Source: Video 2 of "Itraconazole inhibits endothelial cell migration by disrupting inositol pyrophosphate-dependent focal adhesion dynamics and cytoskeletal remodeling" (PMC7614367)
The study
The authors ask how itraconazole, an antifungal drug being repurposed as an anti-angiogenic agent, acts on endothelial cells. They use protein-binding assays, immunostaining and live imaging, and examine the actin cytoskeleton, focal adhesions and the inositol kinase IP6K1.

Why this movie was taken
It is the drug-treated half of a pair; Video 1 shows the DMSO control. The cells are human umbilical vein endothelial cells (HUVECs) expressing LifeAct-mScarlet, which labels actin filaments (red). Other experiments in the same figure used 3 µM itraconazole for 24 h; the dose is not restated for this movie. Single panel, one cell filling most of the field, confocal microscope, cells on a glass-bottom dish. The methods give one picture per minute for 30 min; the file holds more frames than that, so the exact time per movie frame is unsure. No clock or scale bar is visible in the frames supplied.

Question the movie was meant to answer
How do actin filaments behave over time in an itraconazole-treated endothelial cell?

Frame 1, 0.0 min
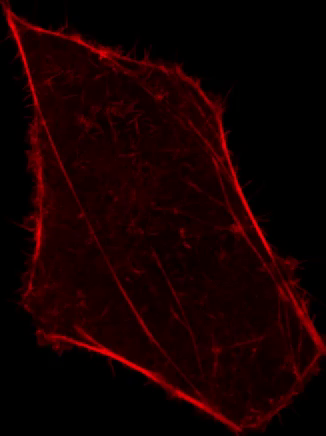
This endothelial cell probably holds its shape by pulling on actin bundles anchored to the glass. In endothelial cells generally, myosin II tenses stress fibres whose ends are held by focal adhesions, while polymerisation at the edge pushes out filopodia and lamellipodia. Migration and vessel sprouting need both, with filaments and adhesions continually built and dismantled. The movie asks how that turnover behaves under itraconazole. LifeAct reports filamentous actin only, so adhesions, myosin and IP6K1 must be inferred.

At the start, the cell carries most of its bundled actin at the periphery. Thick cables follow its long sides, and inward-curving stretches between pointed corners suggest contractile edges strung between strong adhesions. The interior has few stress fibres: one long, straight fibre spans much of the cell, already weakest midway, with thinner ones nearby and along one flank. A faint strand links a short central rod to the flank fibres. Elsewhere lie short, randomly oriented actin rods and small foci, which could be microvilli or ridges on the upper surface, short bundles, or remnants of dismantled fibres. Fine spikes, probably filopodia or retraction fibres, fringe the margin, but no broad lamellipodium marks a clear leading edge.

The sparse interior may reflect the drug, but one cell without its DMSO control cannot show that, and a single frame cannot reveal turnover.

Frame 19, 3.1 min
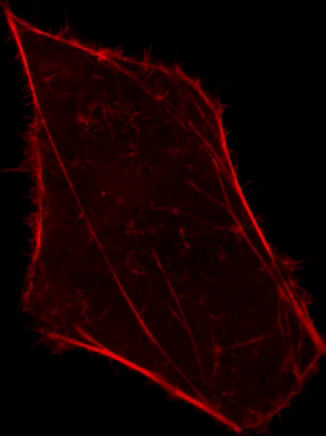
The cell's actin is turning over at two speeds. The load-bearing bundles stay put: the edge cables, the long fibre and the thinner internal fibres keep their positions and anchorage, so tension and adhesion are probably balanced here. Stable shape does not mean frozen filaments, because subunits can exchange within an intact bundle without LifeAct showing it.

The fine actin is livelier. From the inward-curving long side, a thin spike lengthens over the last minute or so until it leaves the field, while another spike farther along that edge disappears. This looks like filopodial growth, probably by formin- or Ena/VASP-driven polymerisation at the tip, so the treated cell can still assemble actin. The short rods near the narrow end bend and regroup, which fits motile microvilli or ridges better than inert fibre remnants. A compact actin spot, possibly an endocytic patch, also appears and persists.

The fainter central meshwork may reflect disassembly, but a small focus shift could look the same.

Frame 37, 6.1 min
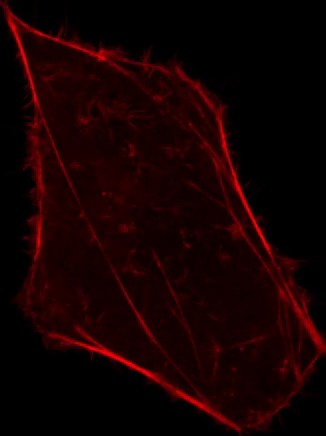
The cell keeps its main tension-bearing frame and goes on remodelling the fine actin. The filopodium that grew from the inward-curving side shrinks back and is gone by about 5 min, while the edge cable at its base holds its line. Its tip probably stopped polymerising, letting rearward flow and depolymerisation at the base draw it in, so under the drug this cell can both build and dismantle a protrusion. At the blunt corner below, the end of that same cable dims and loosens into finer strands from about 5 min, and a faint actin fringe reaches slightly outward in the last frame, perhaps local Arp2/3-driven ruffling where the cable no longer restrains the membrane. There is no advancing front.

The compact spot persists and gains a neighbour, and more puncta appear near the far end. Its life of minutes makes my endocytic patch less likely, since those actin bursts usually last tens of seconds; a microvillus seen end-on or a small podosome-like core fits better.

The long and central fibres do not break, so their anchors presumably still hold. The faint strand between the short central rod and the flank fibres is different: its inner half falls almost to background by about 4 min, so a weak connection can be lost while strong ones stay.

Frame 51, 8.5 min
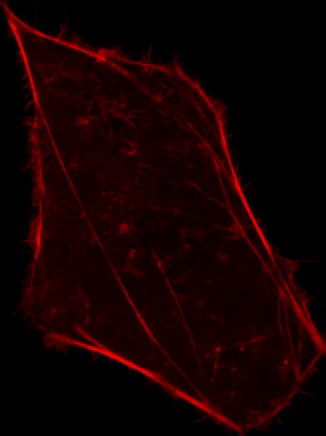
The cell keeps rearranging its cortical actin in small local patches, while the tension-bearing frame stays in place. The edge cables, the long fibre and the short central fibre hold their lines, with no visible thinning or new bundles.

In the interior, a diffuse actin smear beside the long fibre gathers by about 8 min into a compact, brighter patch, and a blob nearer the upper rods opens into a hook. These could be microvilli or membrane ridges clustering and bending, perhaps through local Arp2/3 assembly or myosin pulling; the hook might also be a small ruffle curling. The persistent spot and its neighbour, by contrast, fade. Since one patch strengthens as others weaken while nearby fibres stay sharp, local turnover explains this better than focus drift or bleaching.

The fringe at the blunt corner has drawn back slightly, so the possible ruffle I noted did not become a sustained protrusion. Actin remains dynamic under the drug, but its remodelling has not moved the cell.

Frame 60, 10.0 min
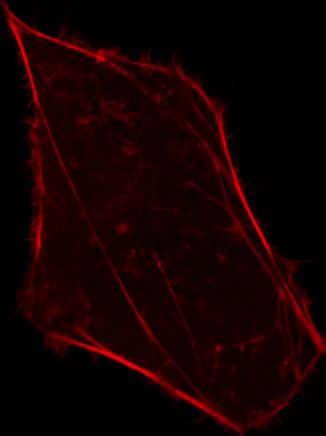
The cell pushes out again at its blunt corner while the tension-bearing frame stays put. The actin fringe there, which had drawn back, returns to about the line it reached at 6.1 min and carries a few fine spikes, with loose actin behind it. This fits renewed Arp2/3-driven ruffling with small filopodia, probably where no taut cable restrains the membrane. My last note treated this ruffle as spent; it now looks more like a corner that alternates between protruding and withdrawing, still without a sustained advance. A short spike also stands out more clearly from the nearby side.

On the upper surface, the hook loses its shape and spreads into loose strands below the upper rods, and the compact patch beside the long fibre becomes more ragged. Their filaments are probably being disassembled or splayed apart, as when a small ruffle collapses. The neighbouring stress fibres stay sharp, so defocus is unlikely.

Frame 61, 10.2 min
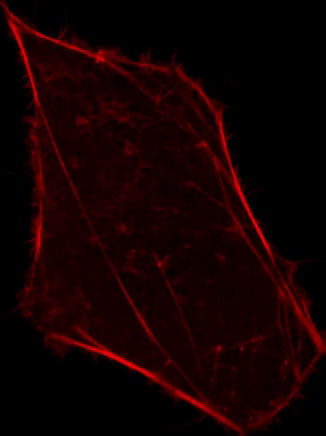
The cell reshuffles cortical actin between small patches within about a minute, while the cables, long fibre and corner fringe do not measurably move. Each recorded picture is held for six movie frames, so this single step spans the full minute between exposures. Below the upper rods, the loose strands left by the hook draw into a compact knot, and the rods themselves shift and bunch. The patch beside the long fibre fades, while a small focus near the flank fibres and another at the inner end of the short central fibre become brighter, the latter by about half.

Gains and losses side by side suggest local assembly and disassembly, or microvilli and ridges tilting through the focal plane, rather than a cell-wide change. The knot qualifies my last note: the hook's actin was probably regrouping as well as dispersing. The focus at the fibre's end might be actin added near its anchor, or a microvillus cluster lying over it; LifeAct cannot separate these, and one step cannot show whether any of these changes will last.

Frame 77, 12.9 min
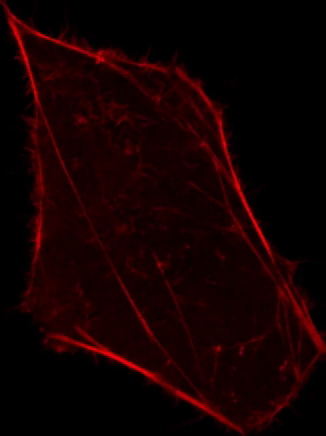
The cell withdraws the ruffle at its blunt corner while the edge cables hold their lines. From about 11.5 min the loose actin there thins, and the border running up to the side cable sharpens into a smoother, slightly inward-curving line. Branched assembly has probably slowed, letting depolymerisation and cortical tension pull the membrane back. This is the second withdrawal I have noted, supporting a corner that alternates without advancing. Just outside the neighbouring cable's end, a ragged fringe rounds into a compact tuft, perhaps a ruffle folding back. A long, fine spike on the opposite flank also shortens, probably a filopodium retracting.

The internal stress fibres are less fixed than the cables. The long fibre and the short central fibre have crept toward each other since the start, each sideways by half its width or slightly more, so they may be settling into a new force balance or their anchors may be giving slowly.

On the cell body, the knot below the upper rods loosens, but the focus at the central fibre's inner end dims only slightly and stays well above its brightness before 10 min, so it is more than a one-minute flicker. Near the far end, two small foci are bright and elongated by about 12 min, so the dimming elsewhere is not simply bleaching.

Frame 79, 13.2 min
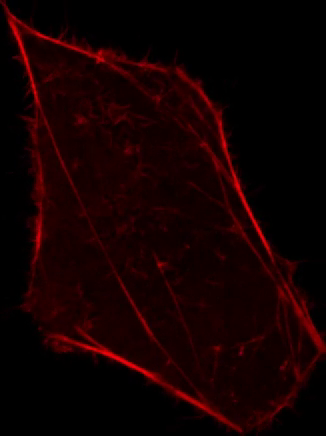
The cell's load-bearing actin does not visibly change in this single step, which again spans about a minute: the edge cables, long fibre and short central fibre keep their lines, so tension and anchorage probably remain balanced. The blunt corner draws in slightly further, and the faint spike at its tip becomes shorter and dimmer, so the withdrawal is still under way and that filopodium or retraction fibre is being lost.

The cortex keeps reshuffling. Actin at the inner end of the central fibre brightens by about a quarter and extends a short sideways arm, while loose actin gathers beside the inner tip of the short bundle near the blunt corner. The tuft outside the neighbouring cable's end opens into a broader, looped fringe, so it had not settled into a stable structure.

The focus on the central fibre has now lasted about three minutes at the same place and is still gaining actin, which makes sustained assembly there, perhaps near an anchor, more plausible. A microvillus or ridge cluster lying above the fibre could look the same.

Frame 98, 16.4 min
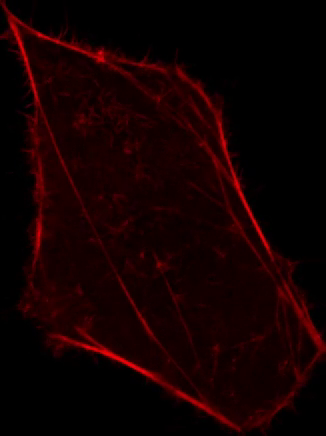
The cell breaks its clustered cortical actin into finer pieces while the load-bearing frame stays anchored. The thick, curved rods near the narrow end loosen from about 14.9 min, and by 16.4 min they are a wider scatter of short, thin filaments. Bundles are probably being unbundled or severed, perhaps by cofilin, or clustered microvilli are separating; a slight focus shift could sharpen this pattern. The two foci near the far end fade after about four minutes, so they too were transient.

The blunt corner regains loose actin and edges outward slightly, a third small excursion that fits alternating ruffling without advance. Below it, the tuft outside the cable's end shrinks.

The focus at the central fibre's inner end now persists, and weaker spots appear beside it, midway along the fibre and near its outer end. This slightly favours actin being added along the fibre over a passing cluster, but microvilli lying above it remain possible.

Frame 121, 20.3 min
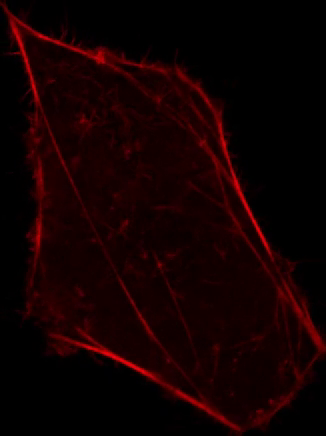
The cell lets the blunt corner retreat again while the main cables and the long internal fibre hold their lines. Loose actin there thins and the margin draws inward, leaving a short spike at the tip, probably a retraction fibre or surviving filopodium. This third withdrawal fits weakening branched assembly against steady cortical tension.

On the adjoining side, the fringe near the narrow end loses several spikes and breaks into small actin clumps, as if filopodia were collapsing into little ruffles. A fine spike emerges nearer the pointed tip, so protrusions are still being made.

On the cell body, the scattered filaments partly regroup: one cluster tightens into a star-like focus from about 18.3 min, and the curved strand beside the long fibre shortens into a clump. New puncta brighten along the far end.

The focus on the central fibre loses about a fifth of its signal and the weaker spots dim by 20.3 min, yet the focus still stands clearly above its level before 10 min. Ten minutes at one place is longer than a passing flicker, but the lack of further gain gives no support for steady strengthening of the fibre.

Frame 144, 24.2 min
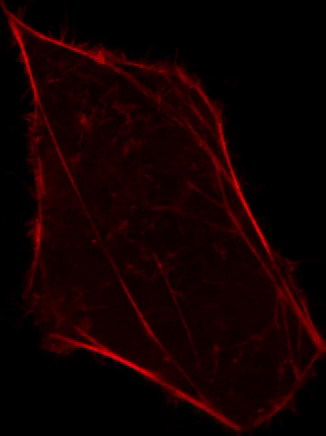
The cell keeps its edge cables anchored while its finer actin is rebuilt. The strand between the short central rod and the flank fibres returns during this interval, along about the same line as the faint strand that was lost after 3 min, while the rod itself keeps brightening. This looks like an old connection being rebuilt, perhaps by short filaments being aligned by myosin, although a persisting strand coming back into focus could look similar. The long fibre's midsection, always its weakest part, loses about a fifth of its signal. The fibre does not break, but since the start it has crept sideways toward the cell's middle by nearly its own width, so it is held without being fixed.

Near the narrow end, the star-like focus rounds up by about 22.9 min and persists, while filaments beside it join into thicker, branching strands and the neighbouring clump loosens. This regrouping fits microvilli or small ridges merging and separating. The fine spike near the pointed tip is gone by 21.7 min, but fresh short spikes emerge along the same side where filopodia had seemed to collapse, so that margin is still initiating protrusions. The bright puncta at the far end largely fade, and the blunt corner does not advance.

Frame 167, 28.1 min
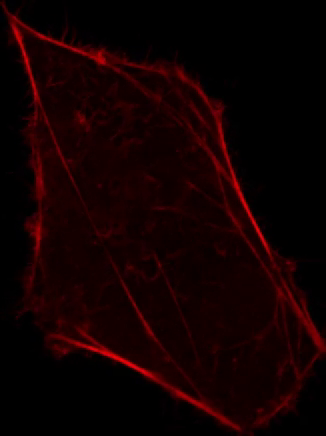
The cell folds small ruffles along its edge while the edge cables stay anchored. The blunt corner makes a fourth small excursion, reaching outward at about 25 min and ebbing again by 28.1 min, with a short spike left at its tip, so the alternation continues without net gain. Midway along the side between the narrow end and blunt corner, a clump bulges outward from about 26 min. The fringe outside the opposite flank cable curls into a compact ring, and the tuft beyond the cable's end near the blunt corner becomes loop-like. Branched actin is probably pushing out membrane that cannot attach to the glass, so it folds back instead of advancing.

On the cell body, short pieces join into curved strands: one arcs against the long fibre at its faint midpoint, and another loops toward the central fibre's inner end. These fit small curling ridges. The long fibre's midsection stays about a quarter to a third weaker than at 20.3 min, so slow local thinning is more plausible than I allowed; the fibre does not recoil, though it creeps slightly farther sideways. The rebuilt strand between the rod and the flank fibres persists, favouring a real bundle over a passing focus effect. The star-like focus also lasts but elongates, and the clump beside the long fibre shrinks to a dot.

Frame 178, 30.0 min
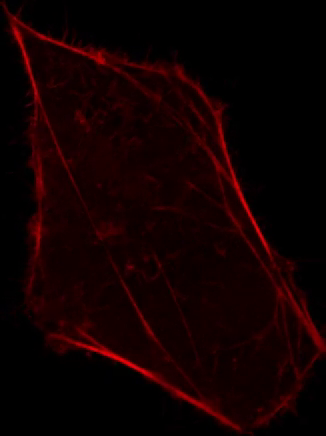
The cell gathers cortical actin into a fan beside the long fibre's weak midpoint. The arc there keeps its shape until about 28.8 min, then by 29.7 min has become a broader, brighter, ragged patch. A curling ridge probably spread into a small dorsal ruffle through new branched assembly, though a ridge tilting into focus could look similar. At the free end of the loop reaching the central fibre, actin condenses into a compact dot by 28.5 min and stays; a second dot follows by 29.7 min.

The long fibre remains faint around the fan. This stretch was its weakest from the start and has lost only about a third of its signal since about 20 min, so it has thinned modestly; its two halves stay aligned without recoil, although the whole fibre now lies about its own width to the side of where it began. The blunt corner loses its outward spike and its margin smooths, while the ring outside the opposite flank cable loosens.

Over the movie, this treated cell remodels its cortex and small protrusions within minutes. Its edge cables and outline barely move, and its internal fibres creep only slowly. Whether the drug causes that needs the DMSO control.

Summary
This endothelial cell carries tension on actin bundles, presumably myosin-driven and adhesion-anchored, while a faster cortex continually rebuilds small protrusions. LifeAct shows only filamentous actin, so myosin and adhesions are inferred. From 0 to 30 min the main edge cables keep nearly the same lines and the cell's area changes by only about 1%. The internal fibres are less fixed: the long fibre creeps sideways by about its own width, and the short central fibre shifts toward it by about 14 min and then partly back.

Fine actin turns over within minutes. A filopodium lengthens by 3.1 min and is gone by about 5 min. The blunt corner pushes out slightly at about 6, 10, 16 and 25 min and draws back between, ending slightly behind its starting line. On the cell body, probable microvilli or ridges cluster, loosen and regroup, including the rods that scatter by 16.4 min.

Some connections change slowly. A strand between a short central rod and the flank fibres fades after 3 min and is rebuilt on about the same line between 20 and 24 min. The long fibre's midsection, weakest from the start, loses about a third of its signal from about 20 min to the end, without recoil.

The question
The movie answers the question partly. In this treated cell, the edge cables hold their positions and internal fibres creep slowly, while cortical actin and small protrusions remodel within minutes. The frames at 0.0, 8.5, 20.3 and 30.0 min show the stable frame, while 8.5, 12.9 and 20.3 min show changing cortical patches. The cell neither spreads nor migrates visibly, and broad lamellipodia are absent.

Actin is therefore not globally frozen, but steady bundles do not prove slow subunit exchange. The DMSO cell of Video 1 also keeps most of its outline and its long fibres in place while its cortex churns, so a stable frame is not peculiar to the drug. Its clear difference is many more stress fibres crossing the interior. The wild-type treated cell of Video 6 has many fibres, ruffles broadly at one end and loses about 8% of its area, so the sparse, quiet state is not common to every treated cell. These are single cells, so the drug's effect remains unproven. The file holds 30 pictures, each repeated six times, which matches one per minute; events faster than a minute cannot be timed.

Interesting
1. The long fibre slides sideways and weakens midway while its two halves stay aligned. In fibroblasts, spontaneous strain sites lengthen in under a minute and are repaired within about ten (PMC3749209), so this slower change fits local disassembly or slipping anchors better. I am fairly sure of the slide, moderately sure of the fading, and unsure of the cause; the adjoining fan may merely be a ruffle above it. Paxillin and zyxin imaging with z-stacks, then laser cutting to test tension, could separate these.

2. The blunt corner alternates between advance and withdrawal where two taut edges meet, four times in the movie. Cortical tension or weak adhesion might stop Arp2/3-driven protrusion from becoming sustained. I am fairly sure of the alternation, but not that it is periodic. Kymographs with paxillin imaging, and Arp2/3 or myosin inhibition, would test this.

3. The strand between the short central rod and the flank fibres is lost and then returns in about the same place, while the rod nearly doubles in brightness from about 11 to 26 min. The cell may be rebuilding a connection between surviving anchors, or the strand may leave and re-enter focus; my confidence is low to moderate. Z-stacks with labelled myosin light chain and paxillin could decide.

